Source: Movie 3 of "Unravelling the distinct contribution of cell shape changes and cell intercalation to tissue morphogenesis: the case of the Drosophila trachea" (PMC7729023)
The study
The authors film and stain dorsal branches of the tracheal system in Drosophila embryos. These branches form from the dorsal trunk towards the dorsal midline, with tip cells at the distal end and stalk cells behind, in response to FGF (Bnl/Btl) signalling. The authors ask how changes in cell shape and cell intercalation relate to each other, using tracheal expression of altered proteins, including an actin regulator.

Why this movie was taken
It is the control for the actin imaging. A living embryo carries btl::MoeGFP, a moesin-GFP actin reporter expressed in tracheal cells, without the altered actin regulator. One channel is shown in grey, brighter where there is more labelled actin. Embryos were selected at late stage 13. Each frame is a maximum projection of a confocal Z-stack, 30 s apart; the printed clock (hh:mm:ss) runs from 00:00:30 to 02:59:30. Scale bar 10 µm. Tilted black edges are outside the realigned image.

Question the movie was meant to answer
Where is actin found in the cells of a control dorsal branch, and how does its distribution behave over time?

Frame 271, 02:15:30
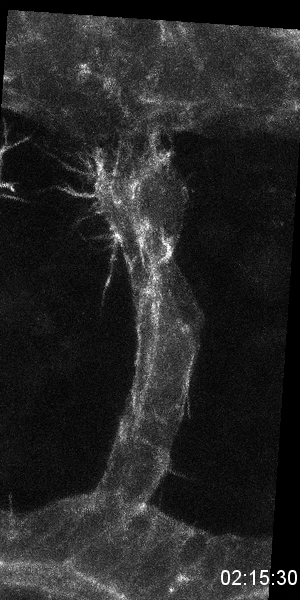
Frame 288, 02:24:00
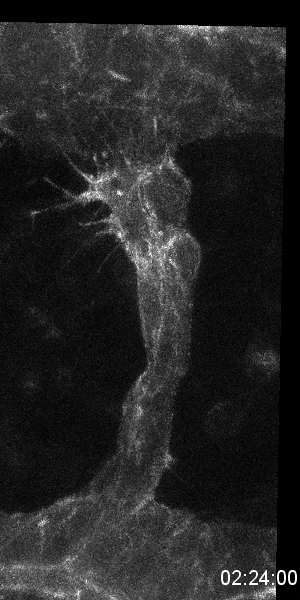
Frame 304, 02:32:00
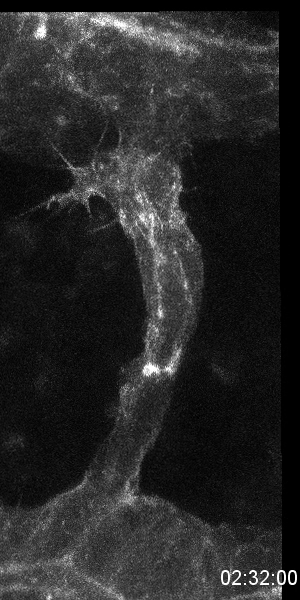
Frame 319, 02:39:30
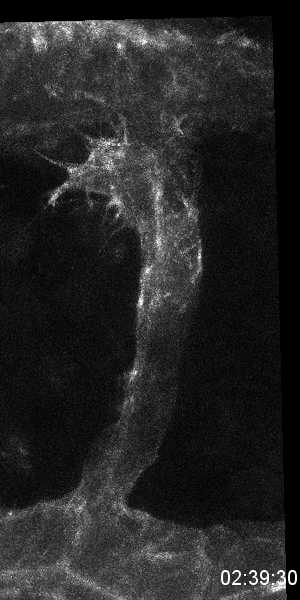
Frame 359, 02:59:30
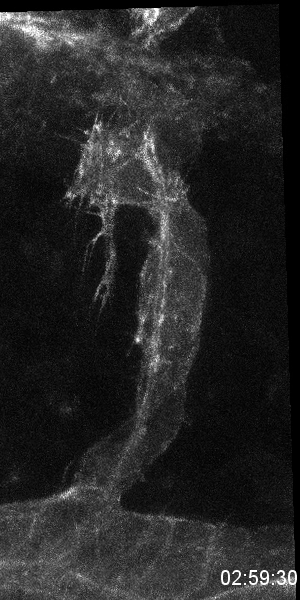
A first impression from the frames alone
The edge of the upper stalk cell moves forward by about one branch width, then largely returns. Seen: a drop in labelled actin marks an edge that goes from about 14 µm from the trunk (02:32:00) to about 19 µm (02:39:30) and lies near 13 µm at the end. It is especially sharp at 02:39:00-02:39:30, with a poorly labelled lower stalk beyond it. The axial core is one continuous streak by the end. Inference: basal cell bodies may slide past one another reversibly before apical junctions commit to end-to-end order, so intercalation could be a trial-and-error process and partly uncoupled from apical remodelling. The step in label makes a real cell boundary more likely than a chain of unrelated flares.

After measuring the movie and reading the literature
Moving actin edge in a tracheal branch stalk
In one fly embryo, the bright-to-dim actin edge along a tracheal stalk shifts about 7 micrometres towards the tip and comes part of the way back in steps, and without a membrane or junction label the movie cannot show whether a cell's rear moved or only the actin under its surface.

What cannot be settled comes first: whether a cell moved. That needs a membrane label in single cells and a junction marker. This movie has only actin, in one branch of one embryo, and no second control actin movie exists.

In the last half hour, the stalk has a brighter upper part and a dimmer part next to the trunk. The first reader saw the edge between them advance and return, and read it as a cell rear sliding reversibly.

The edge is real. Its steepest drop is about 10 µm from the trunk at frame 299, 12 at 305, 16-17 at 308-314 and 17.5 at 320, with a single-frame peak of 18.7. Its path is more coherent than any of 30 time-shuffled versions. The neck falls from 46 to 22 grey levels between frames 310 and 320 while trunk and upper stalk stay level, so bleaching and global focus are unlikely. Strong neck dimming happens once in 359 frames.

The return is less tidy. The edge fades at frames 324-327, reappears near 14 µm, goes forward to about 17 twice more, and ends at 12.5-12.7. One actin arc moved about 5 µm tipward between frames 331 and 333 (by eye) while the label drop hardly moved.

The outline gives mixed evidence. During the main advance the narrowest point of the stalk stays within about 1 µm (frames 313-323), which speaks against sliding bodies. But from about frame 344 to 358 that notch moves trunkwards with the edge, and the upper stalk widens, as a re-extending cell would. The neck also narrows during the advance by one threshold, though not consistently by another. The low overall correlation (0.13) is weakened by detector errors. The drop also appears in the dimmest third of pixels and spans the stalk, as a boundary between differently labelled cells would.

I lean towards cortical actin shifting and refilling (about 45%) over retraction of a basal cell rear (about 38%), a narrow margin. Reversible sliding of whole bodies has no specific support (about 8%), and trial-and-error intercalation is untested. The other movies do not help: 0 of 3 show the event, but they differ in label, genotype or length.

The paper already reports transient basal flows, transverse bars possibly at junctions and an apical streak. Its Fig. 3c panels miss the episode. Basal pulses and reversible contractile steps are known in other fly tissues. What is left as new is one roughly 7 µm excursion of one edge: modest.

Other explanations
1. Real retraction and re-extension of the upper cell's basal rear. About 38%. For: the three 'against' points above; transverse bars at the step in frames 299, 304, 338, a signal the authors say may mark a junction. Against: edge lost at 324-327; narrowing not robust to threshold; notch still during the main advance.

2. Whole cell bodies sliding past each other reversibly, i.e. trial-and-error intercalation (first reader). About 8%. For: nothing specific. Against: outline bulges stay during the advance. Untested: nuclei were not tracked here, and apical junctions are not labelled (the axial streak is actin, not Ecad).

3. Unrelated flares plus detector jumps. About 6%. Against: time-shuffle test, progressive movement in 299-320. It does explain part of 323-359.

4. Focus, Z-range or registration. About 3%. Against: trunk and upper stalk steady while the neck halves; no frame jump. Not excluded: change in depth hidden by maximum projection; Methods mention recentring and StackReg.

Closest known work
Nearest opened: PMC7729023 (source). Same movie; reports transient basal flows and perpendicular bars possibly at junctions. What is left as new: the roughly 7 µm advance and partial return of one label edge, n = 1.

PMC11001887 (opened, passages): pulsatile basal actomyosin with ruffling and spreading in Drosophila follicle cells. Same kind of basal actin dynamics; different tissue, with cell edges resolved.

PMC5589913 (opened, passages): contractile steps that reverse when Rab35 is lost during germ-band intercalation. Same idea of reversible steps; apical interfaces, and reversals are the mutant state.

PMC6119192 (search abstract only, not opened): oscillating junction-based lamellipodia with F-actin in endothelial rearrangement. Closest idea to rival 1; different species, junction markers used.

PMC8570695 (search abstract only): neighbour exchanges along the apical-basal axis in lung.

Ten searches found nothing on reversible basal edges in dorsal-branch stalk cells; classic tracheal intercalation papers were not returned, so this is a weak negative.

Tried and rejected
- First masks leaked into neighbouring tissue; positions re-measured with a traced contour.
- A check made the gap look clearly darker than the lower stalk (27 vs 40); the traced contour gives 22-23 vs 26-32, so it is not used as proof of depletion.
- Neck narrowing was not robust to an adaptive threshold; neither claimed nor dismissed.
- The 0.13 edge-notch correlation is not treated as decisive: both tracks contain detector jumps, and the two move together late.
- Bars as the cell boundary: rejected as a general rule, since one arc leaves the label drop.
- Duplicate frames, splices, trunk dimming: no artefact found.
- Nuclei in Movie 1 were judged by eye only; they looked near-fixed late, but this is not counted as evidence.

